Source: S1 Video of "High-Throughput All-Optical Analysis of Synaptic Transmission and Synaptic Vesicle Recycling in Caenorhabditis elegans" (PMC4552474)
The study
The authors use blue light to activate motoneurons expressing the light-gated channel ChR2 in C. elegans, record calcium in the body wall muscles, and test whether this readout can help find genes needed for synaptic vesicle recycling.

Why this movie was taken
It is an example of the raw bulk recording. A micro-well stamped in a 10% agar pad is filled with pelleted worms (about 1000 per measurement). Body wall muscles express the red calcium indicator RCaMP (brighter when calcium rises), excited at 590 nm; cholinergic motoneurons carry ChR2, stimulated at 470 nm. The movie covers a period before and during blue light. Single widefield view, 10x objective; bulk recordings were made at 20 frames per second for about 130 s, with 120 s of stimulation. Many frames in this file are repeats. No clock or scale bar is visible in the first and last frames; the exact strain and the frame of light onset are not stated.

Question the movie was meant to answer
Does red fluorescence across the well change when the blue light is on, and with what time course?

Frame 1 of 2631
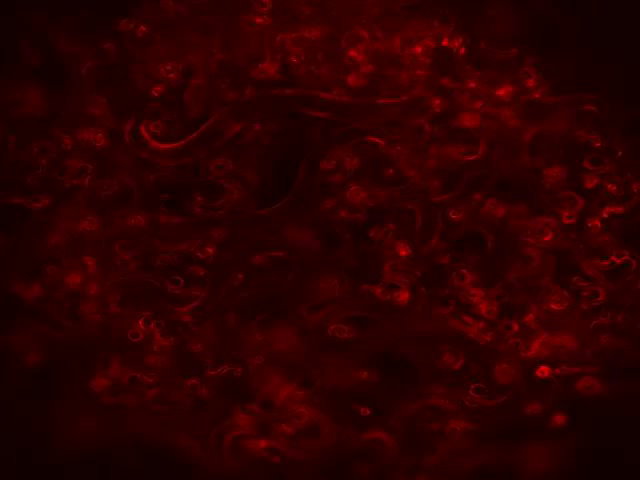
The well holds a tangled pellet of about a thousand worms, and its signal comes from body wall muscle, which runs the length of each animal in four bands beneath the cuticle. Long curved streaks are probably muscle bands of animals lying flat, and the small rings with dark centres are probably worms seen end-on, with muscle surrounding unlabelled gut and gonad; the hazy patches are animals out of focus.

In *C. elegans*, cholinergic motoneurons release acetylcholine from synaptic vesicles onto this muscle, depolarizing it so that calcium enters through voltage-gated channels and triggers contraction. RCaMP reports that calcium. Blue light will open ChR2 and drive sustained release, so the muscle signal should rise and then depend partly on how quickly the terminals recycle vesicles. Receptor desensitization, ChR2 inactivation and muscle adaptation could also shape any decline.

For now the muscle looks to be at baseline, probably before stimulation: RCaMP is dim over most of the well. Brighter spots and bands may be muscle active during spontaneous movement, but indicator expression, depth and overlap of animals also set brightness, so one frame cannot separate these. The useful measure will be the change summed across the population.

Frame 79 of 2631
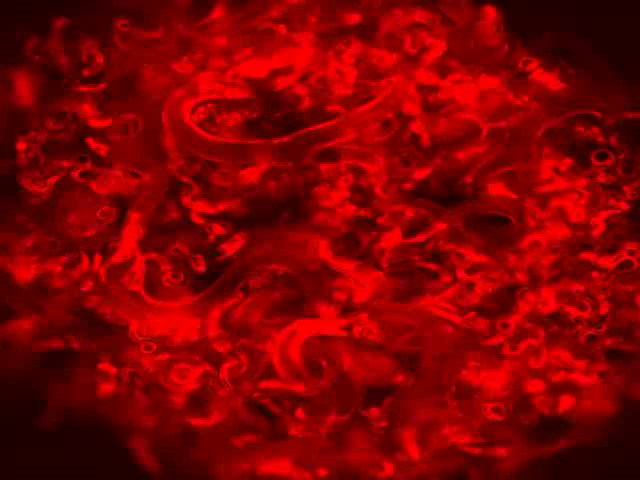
The whole pellet brightens about threefold at once, almost certainly because blue light has come on, and most of this first jump is probably optical rather than muscle calcium. Through frame 76 the animals bend and shift while total RCaMP signal stays flat, so spontaneous movement alone does not produce a population-wide rise. By frame 79 nearly every animal is far brighter, a step of at most three frames (0.15 s if the file plays at the recording rate).

In single worms, brief ChR2 activation of cholinergic motoneurons raises muscle RCaMP by up to about 25%, peaking some 3 s later, whereas blue light adds tissue autofluorescence to the RCaMP channel immediately (PMC3586699). So acetylcholine release has probably just begun, but its calcium response should build over the next seconds on top of this step. Several end-on worms keep dark centres inside bright rings, so muscle contributes, perhaps through direct excitation of RCaMP, as well as gut or leaked light. Only about 1% of the image is saturated. Contraction is unclear, because previously dim bodies have only now become visible.

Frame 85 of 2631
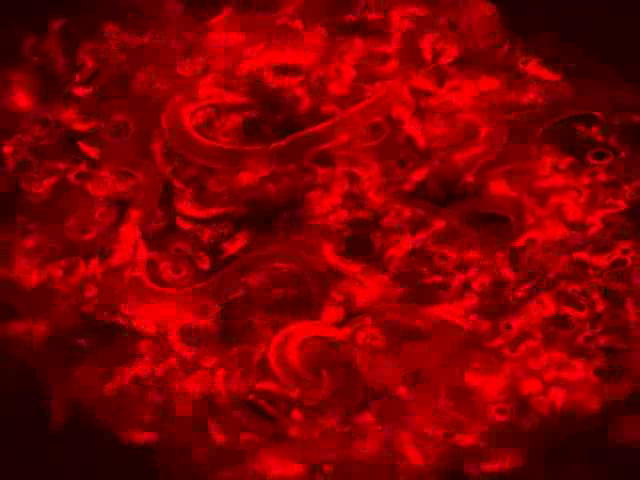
The pellet holds its new brightness level, as expected from a light step whose calcium response has hardly had time to develop. Only six frames have passed (about 0.3 s at the recording rate), and total RCaMP-channel signal is flat, with neither a return to baseline nor a further rise. The motoneurons are probably releasing acetylcholine by now, but this short plateau cannot show it: directly excited fluorescence would persist in just this way, and RCaMP follows muscle calcium too slowly to reveal a brief change.

The animals are also moving within the pellet. The long, curved worm left of centre shifts its bend, and the strongly bent animal near the middle keeps bright bands along its body while its arch becomes slightly rounder. In freely moving worms, cholinergic ChR2 activation causes contraction and often coiling, so evoked contraction may contribute here. Passive pushing by neighbours could look the same, and compression blurs fine posture and local brightness.

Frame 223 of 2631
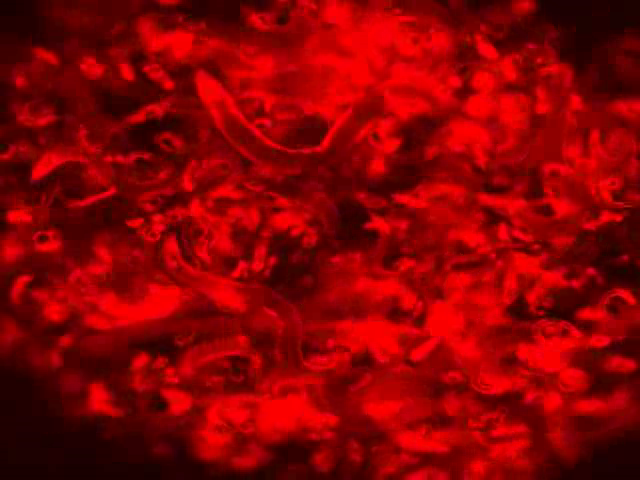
Muscle calcium is probably now rising across the population: total brightness climbs steadily for about seven seconds (at the recording rate), adding roughly 13% to the initial light step. Directly excited fluorescence should not grow this slowly, and RCaMP itself shows no blue-light photoswitching (PMC3586699), so the climb fits acetylcholine release driving calcium into muscle. Contracting muscle also packs its indicator more densely, and animals entering focus could add to the rise.

The worms are not locked in one posture. The long upper worm draws its hook into a rounder U, then opens it as a bright tapered end appears, while its inner edge stays brighter than its outer edge. Muscle on the inside of a bend is normally the contracted side, so calcium is probably higher there, though shortening also packs the indicator more densely. The strongly bent worm leaves the plane or is covered, and another below centre uncurls its hooked end. Residual locomotor drive or jostling by neighbours could explain these movements.

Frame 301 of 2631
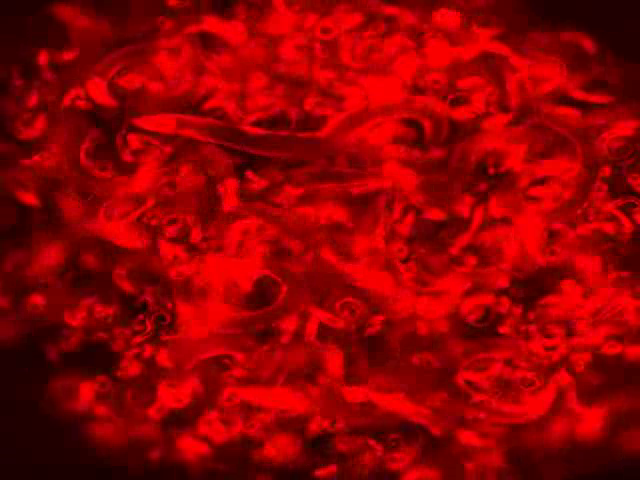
Muscle calcium probably continues to rise for another four seconds (at the recording rate), as motoneurons keep releasing acetylcholine. Total RCaMP-channel brightness climbs by a further 8% of the initial light step and levels off by the end, about 11 s after the jump. That is slower than the roughly 3 s peak seen after a brief pulse in single worms (PMC3586699), as sustained drive could produce, though animals changing depth may add to it.

Posture also changes. The long upper worm holds its U at first, then opens it, fastest toward the end: its tapered end swings outward and down, and the middle flattens while the far part stays arched. Muscle on the inside of the former bend has probably lengthened, though neighbours may have pushed the body straight. Its inner edge no longer stands out as strongly along the flattened part, which fits lower calcium there, less packed indicator, or both.

In *C. elegans*, cholinergic motoneurons also excite GABA motoneurons that relax the opposite muscle (PMC2787625). That inhibition might help explain continued bending and straightening during stimulation, but this movie cannot show it.

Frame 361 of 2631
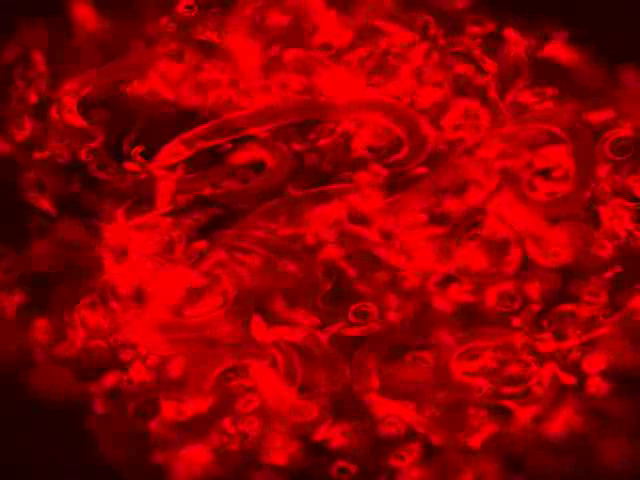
The RCaMP-channel signal levels off at its highest value about 11 to 14 seconds after the jump (at the recording rate), so muscle calcium has probably reached a balance between continuing acetylcholine release and calcium clearance. Recycled vesicles may now be supplying part of that release, although the level reached is mostly the initial optical step and only its slow upper part can be credited to calcium.

The long upper worm reverses its curvature along the part nearest the tapered end. Its sagging middle straightens, then rises over about three seconds into a broad arch as the tip moves down. Muscle on the new inner side has probably shortened while the opposite side lengthened, so evoked excitation has not locked this body into one posture. Both edges remain bright, giving no clear calcium difference between sides, and neighbours could have pushed it.

A neighbour's curved body comes into view in the gap below. Farther down, a bright patch grows as the nearby pellet margin dims, more likely animals crowding together or changing depth than a local calcium rise.

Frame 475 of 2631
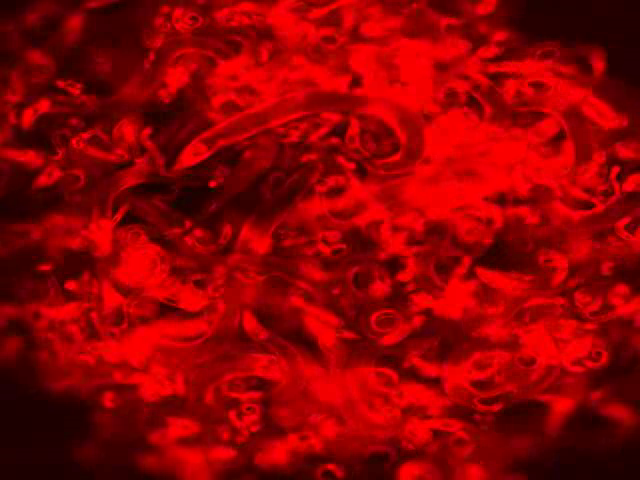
The animals become much less mobile: local movement across the pellet roughly halves between about 13 and 20 seconds after the jump (at the recording rate), while total brightness stays within about 1% of its maximum. Prolonged cholinergic ChR2 drive contracts worms on both sides and paralyses them spastically (PMC6010539), so the slowing fits sustained transmission that the vesicle pool can support, though settling of the pellet could contribute.

The long upper worm now largely holds its arch. Its tapered end draws back toward the body during the first two to three seconds and then stays nearly still, while the bend at the other end barely moves. Sustained excitation of muscle on both sides could shorten the body this way, but tilting or slight backward sliding would look similar.

The neighbour's curved body leaves the gap below. A large patch beside the long worm's bend brightens as the mass on the opposite side of the pellet breaks up. This suggests animals redistributing or changing depth, which is why the well-wide sum is more informative than any local patch.

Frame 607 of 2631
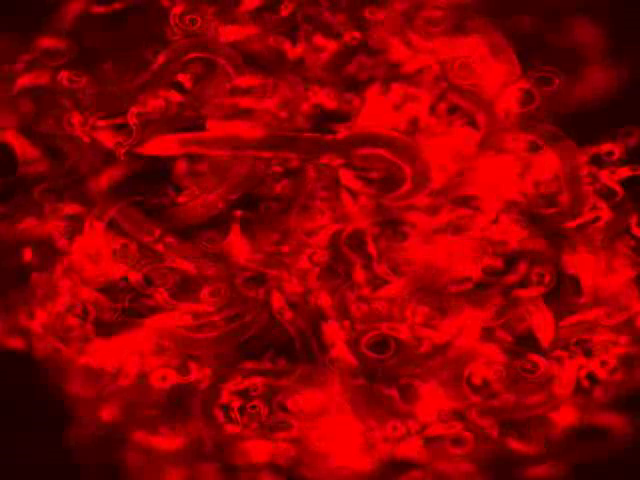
The muscles' slow calcium rise may have started to reverse: about 26 seconds after the jump (at the recording rate), total brightness above the pre-light level is roughly 5% below its maximum. The drop is small, and bleaching of blue-excited fluorescence, animals changing depth or slight calcium decline could each explain it.

The long upper worm holds its arch for about two seconds, then straightens most of its body, fastest in the last two seconds, while its far end stays hooked. Muscle on the arch's inner side has probably lengthened as the opposite side shortened. Its tip also reaches outward, so the earlier drawing-back was not lasting shortening, which weakens that reading. Neighbours may have pushed it, or it may have crawled. The tapered end looks more uniformly bright, from higher calcium, denser indicator or a change in depth.

The large patch beside its bend breaks up within about two seconds, then bright areas re-form nearby while the adjacent pellet margin dims. Animals are again redistributing, so these local swings do not show muscles switching off and on.

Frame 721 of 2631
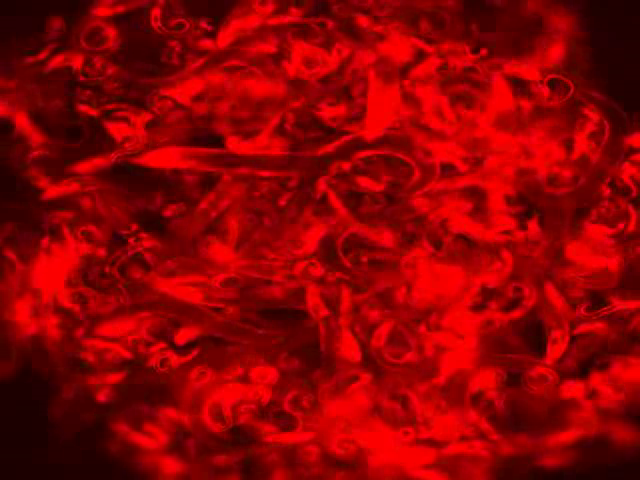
The population signal holds steady to about 32 seconds after the jump (at the recording rate), at around 95% of its maximal rise above the pre-light level. Any calcium raised by sustained acetylcholine release therefore changes little here. Several saturated patches, especially beside the long worm's bend, have shrunk and show individual bodies again, but because the well-wide sum does not fall, animals moving apart or changing depth explain this better than a calcium decline.

The long upper worm keeps its straight body and hooked end, tilting only slightly. Evoked tone in opposing muscles might hold this posture, though crowding could too.

Other animals still move. Near the pellet margin, a tapered end separates from a bright mass after about two seconds, then swings up and outward over the next three toward the long worm's tip. The mass it leaves stays bright. The animal is probably bending actively during stimulation, although neighbours may have pushed it; its later dimming could be lower calcium or loss of focus.

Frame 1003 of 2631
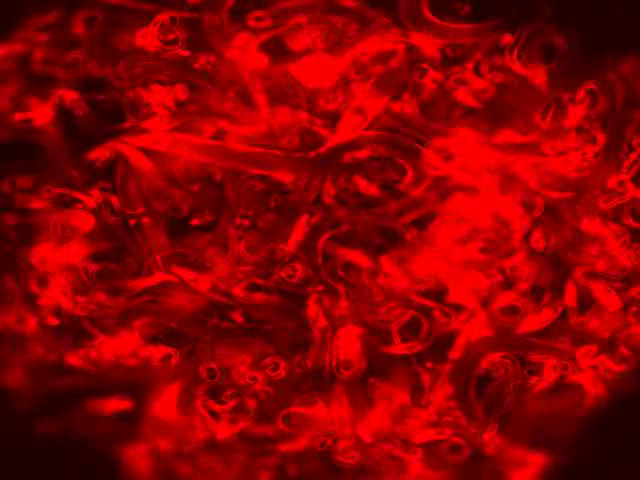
The population signal edges down again, to about 6% below its maximal rise above the pre-light level, some 46 seconds after the jump (at the recording rate). A small decline in muscle calcium would fit synaptic depression or adaptation, but slow bleaching would look the same. The saturated patch beside the long worm's bend expands and merges with its neighbours even as the sum falls slightly, while the pellet's lower margin nearest that patch dims and draws inward; animals crowding together or changing depth explain these local changes. Movement through the pellet keeps slowing, now under half its rate in the first ten seconds of light, as sustained contraction could produce.

The long upper worm keeps its hooked end almost fixed while its straight part gradually tilts, and other bodies come to overlap its tapered end. This may be mostly passive pivoting.

Near the changing margin, a smaller animal sharpens its bend over roughly seven seconds, then largely holds it. Muscle on the inner side has probably shortened and stayed contracted, as sustained cholinergic drive would favour, though neighbours could be holding it bent.

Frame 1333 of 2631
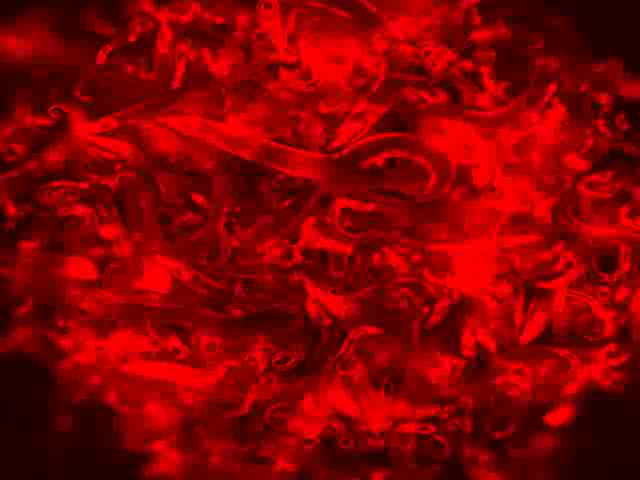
The population signal falls more clearly over this interval, to about 11% below its maximal rise above the pre-light level, some 63 seconds after the jump (at the recording rate). Synaptic depression, receptor desensitization, ChR2 inactivation or muscle adaptation could lower muscle calcium this gradually, and bleaching of blue-excited fluorescence could contribute. The saturated patch beside the long worm's bend gradually narrows and fragments while the lower margin on the opposite side of the pellet fills with bright bodies, so animals are also redistributing.

The long worm barely changes for about 11 seconds, then its straight part tilts and bows slightly as its hook shifts outward. Its neighbours' crowding or its own bending could do this. Beyond its tapered end, a slender body end, probably a tail, appears tightly coiled and stays so for at least six seconds. Sustained contraction on its inner side would fit cholinergic drive, though when it coiled is unseen. The bent animal near the lower margin shifts and disappears from view, so its hold was temporary or it left focus.

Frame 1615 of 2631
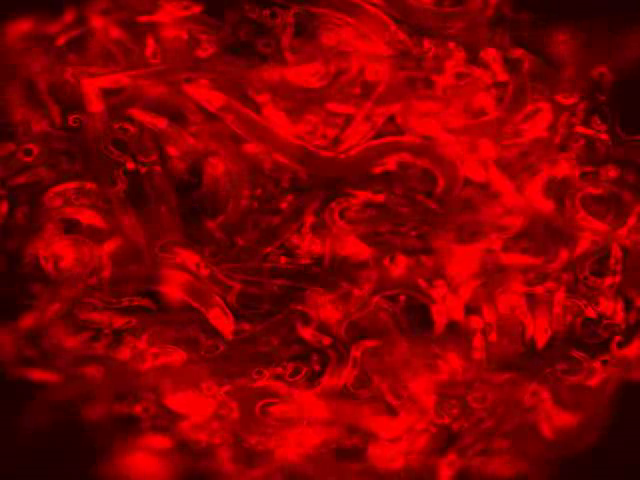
The population signal nearly levels off, staying about 12% below its maximal rise above the pre-light level some 77 seconds after the jump (at the recording rate). Any decline in muscle calcium has therefore slowed, as it might if recycled vesicles are matching release, although the large optical step beneath prevents a direct reading. The saturated patch beside the long worm's bend breaks up further into separate bodies while animals spread along the lower margin, which is mostly redistribution because the sum hardly changes.

The tail-like end beyond the long worm's tip shifts position but still looks coiled, extending the apparent hold to about 20 seconds. Keeping its shape while moving favours sustained contraction on the inner side over neighbours pinning it.

Elsewhere, a tapered end across the pellet swings downward over about seven seconds, fastest near the end, and its bright edges resolve around a dimmer core, as expected for muscle around gut. It is probably bending actively, though rolling, a focus change or crowding could contribute. The long worm sags slightly while keeping its hook.

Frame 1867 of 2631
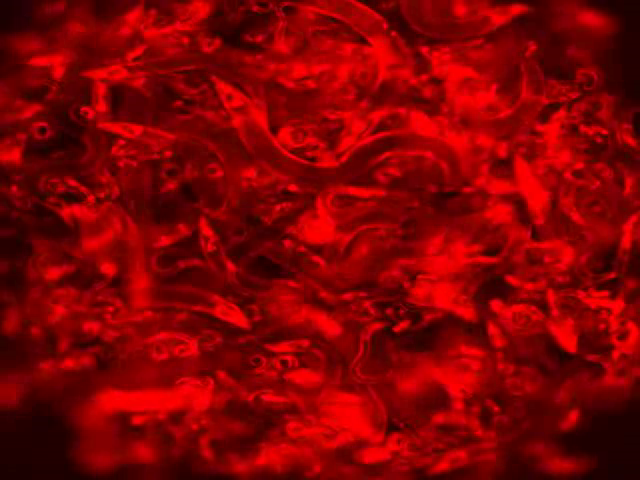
The population signal slips to about 15% below its maximal rise above the pre-light level, 89 seconds after the jump (at the recording rate). More of the saturated region beside the long worm's bend resolves into separate bodies, and the well-wide sum falls slightly as well, so redistribution within the view is not the whole explanation. A modest calcium decline from synaptic depression, receptor desensitization or muscle adaptation is plausible, with bleaching of blue-excited fluorescence the main rival.

The tapered end that swung downward curls further over the first two seconds, then reverses. Its body straightens and the tip moves outward, fastest around eight to ten seconds into this interval. Muscle on the inner side has probably lengthened as the opposite side shortened, so sustained stimulation has not locked this animal in its bend; neighbours may have helped push it.

The long worm's sag deepens into an S-shaped body, which suggests opposite muscle sides are shortened in adjacent regions, or that crowding bends it. The coil beyond its tip can no longer be followed clearly.

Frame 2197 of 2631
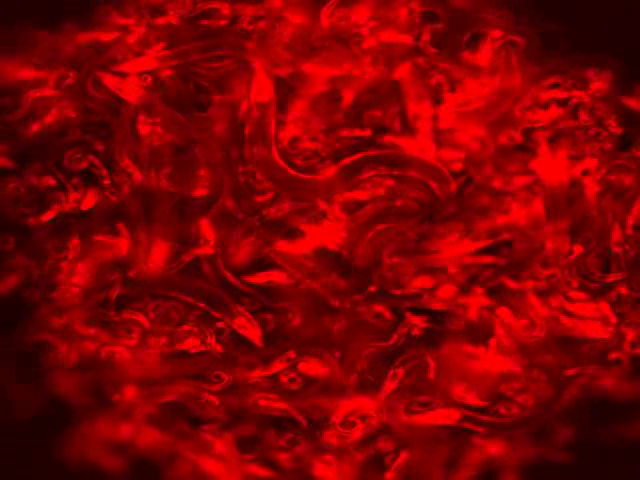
The slow decline continues: about 106 seconds after the jump (at the recording rate), the population signal is some 18% below its maximal rise above the pre-light level. Bright areas merge again beyond the long worm's hooked end while the lower margin dims and a bright mass there breaks up, so animals are redistributing, but the field-wide total still falls. Falling muscle calcium or bleaching of blue-excited fluorescence could each account for that.

The tapered end that had straightened bends downward again over about 11 seconds, then partly lifts during the last five. Its inner edge stands out as a bright line, which fits shortened, calcium-rich muscle, and the repeated reversals favour residual locomotor drive over a fixed contraction, though neighbours could push it.

The long worm's tapered end swings steadily upright, deepening its S. The bright line inside its trough continues onto the outer side of the adjoining arch, so edge brightness does not simply mark shortened muscle; expression, body roll or focus probably contribute.

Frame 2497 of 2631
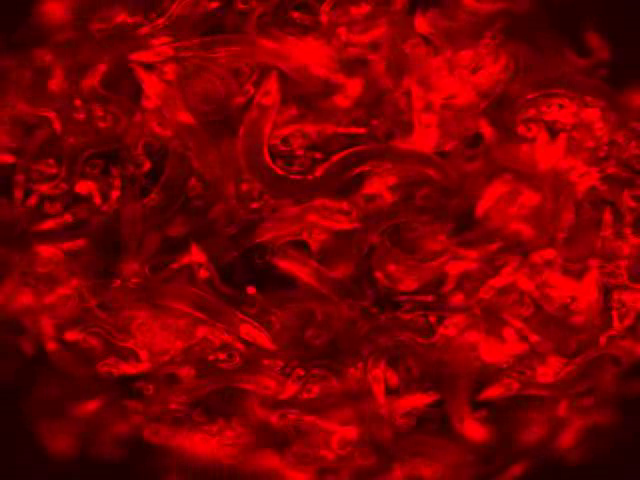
By about 121 seconds after the jump (at the recording rate) the population signal has sunk about 21% below its maximal rise above the pre-light level, slightly under the initial light step. The slow early increment attributed mostly to calcium has thus been cancelled in the total, either because muscle calcium has fallen back or because the optical part has bleached. In single wild-type worms the evoked contraction lasts through two minutes of such stimulation (PMC6010539), so release may well continue at this level. A 120 s stimulus should be ending about now, but neither onset nor offset is marked. The central saturated patch breaks into elongated bodies, mainly in the last five to seven seconds, while the lower margin refills, again pointing to redistribution.

The long worm's trough tightens as its tapered end tips inward, especially late in the interval. Muscle inside that bend has probably shortened, although small animals crowded in the trough could be guiding it. The previously reversing tapered end now barely moves, so its bending is intermittent or it has become wedged. Near the lower margin, a coiled animal keeps its tight curl for about five seconds, as sustained contraction could produce, then is lost from view.

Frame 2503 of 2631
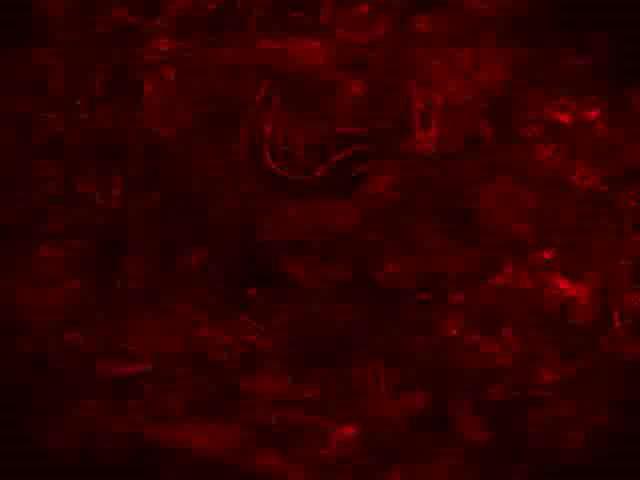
The population's signal collapses everywhere at once, almost certainly because blue light has switched off, about 121 seconds after the jump (at the recording rate) and in line with a 120 s stimulus. The fall is complete by frame 2501, within at most four frames (0.2 s), and then the signal stays level through frame 2503. Acetylcholine release should drop once ChR2 closes, but muscle must still clear its calcium and RCaMP must release it, which takes longer: about 0.4 s for half-decay in the purified indicator and several seconds in worm muscle (PMC3586699). Nearly all of the lost signal was therefore probably blue-light-excited fluorescence, from RCaMP itself or autofluorescence, or leaked stimulus light.

The long worm supports this: its trough keeps its shape and inner bright line, so neither relaxation nor movement explains the dimming. The signal lands about 6% above its level before the light, which may be calcium still raised in the muscles, now read by the 590 nm excitation alone. Coarse compression just after the drop blurs where that excess lies.

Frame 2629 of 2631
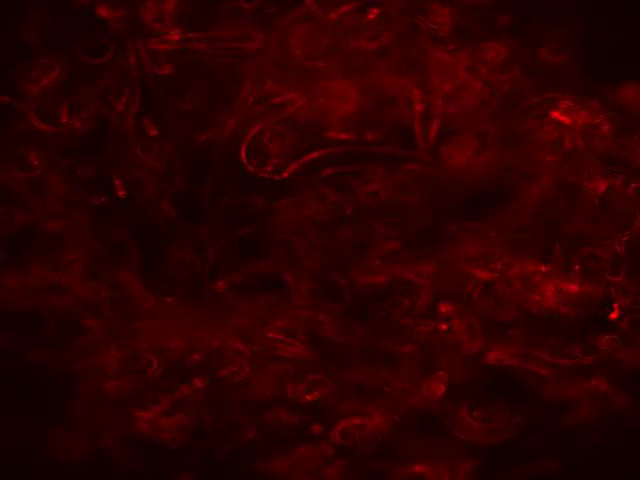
With blue light off, the small signal left above the pre-stimulus level fades: from about 6% at the drop to about 2% some six seconds later (at the recording rate). That slow fall fits muscles clearing leftover calcium as acetylcholine release stops, and single worms likewise take several seconds to about 12 s (PMC3586699). It is small and uneven across the pellet, so redistribution of animals may contribute. Any calcium raised at light-off was therefore modest, which further supports a large direct blue-light contribution to the plateau. Animals without retinal, the cofactor ChR2 needs, would show how much of the step is optical.

The animals still move without ChR2 drive, and local movement picks up again over these six seconds, by roughly half, as expected if imposed contraction is easing. The long worm's trough gradually shifts and rounds, and its tapered end tips over into a hook, most clearly in the last two seconds, while the adjoining arch flattens. Muscle inside the hook has probably shortened under the worm's own locomotor circuit, though crowding may contribute. Its inner edge stays bright, but expression or focus could explain that as well as calcium.

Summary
In this preparation, cholinergic motoneurons excite body wall muscle: blue light opens ChR2, released acetylcholine depolarizes the muscle, calcium enters, and RCaMP should brighten. Sustained output needs vesicle recycling. Times assume playback at 20 frames per second.

For the first 3.8 s, the animals bend while RCaMP stays low and flat. Between frames 76 and 79 fluorescence jumps about threefold across the population, most likely at light onset. It then climbs slowly for about 11 s, by a further 20% or so of the step, holds at its maximum to about frame 400, and declines gradually. By frame 2497 the rise above the pre-light level is about 21% below its maximum. Local movement roughly halves between 13 and 20 s after onset and keeps slowing, although some worms, such as the long one that arches, straightens and becomes S-shaped, go on changing posture.

Between frames 2497 and 2501 (about 125 s) the signal collapses within 0.2 s, with the long worm's posture unchanged. It lands about 6% above its starting level, drifts to about 2% by the end, and movement picks up again. So fast a drop implies that most of the plateau was optical rather than muscle calcium.

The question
Yes, fluorescence across the well changes with the inferred light period, and its time course has several parts: an immediate step, a slow rise peaking about 11 to 15 s later, a slow decline over the remaining 105 s or so, an immediate fall, and a small slow tail. Light timing is inferred, since neither onset nor offset is marked.

The two steps are mainly direct blue-light effects on RCaMP, autofluorescence or leaked light; in single worms the calcium response takes about 3 s to peak and blue light adds immediate autofluorescence (PMC3586699). The slow rise and the tail after light-off are the best candidates for muscle calcium. The slow decline could be falling calcium or bleaching of blue-excited fluorescence, and the signal at 590 nm is not lower after the light than before, which argues against strong bleaching of RCaMP itself. Saturation affects only 1 to 4% of the image, so it does not hide these trends, but moving animals and unknown display scaling limit their size. The movie alone does not show how well release or recycling was sustained. Raw data with the first lit frame subtracted, and worms without retinal, are needed.

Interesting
First, the population slows during stimulation and partly recovers after it. Sustained cholinergic drive causes spastic contraction that wild-type worms hold for two minutes (PMC6010539), which would fit. I am fairly sure of the slowing, but less sure of its cause: the pellet could be settling. Worms without retinal in the same well would test this.

Second, some worms keep reversing their bends under this drive. The long worm re-arches (frames 301 to 361), and another tapered end bends, straightens and bends again (frames 1500 to 2197). Locomotor drive may persist, perhaps helped by GABA motoneurons. I am fairly sure of the movements, but less sure that they are active. Single worms without neighbours, with and without GABA transmission, would test this. A tail-like end beyond the long worm's tip instead stays coiled for about 20 s (roughly frames 1200 to 1615), perhaps from differences in ChR2 expression or light dose; confidence there is low.

Third, only a small excess remains after light-off, although the slow rise early in stimulation was larger. Muscle calcium may have adapted during stimulation, or blue light may itself make the calcium change look bigger by exciting RCaMP more strongly. Confidence is low. Brief light-off gaps during stimulation, read at 590 nm alone, would separate these.

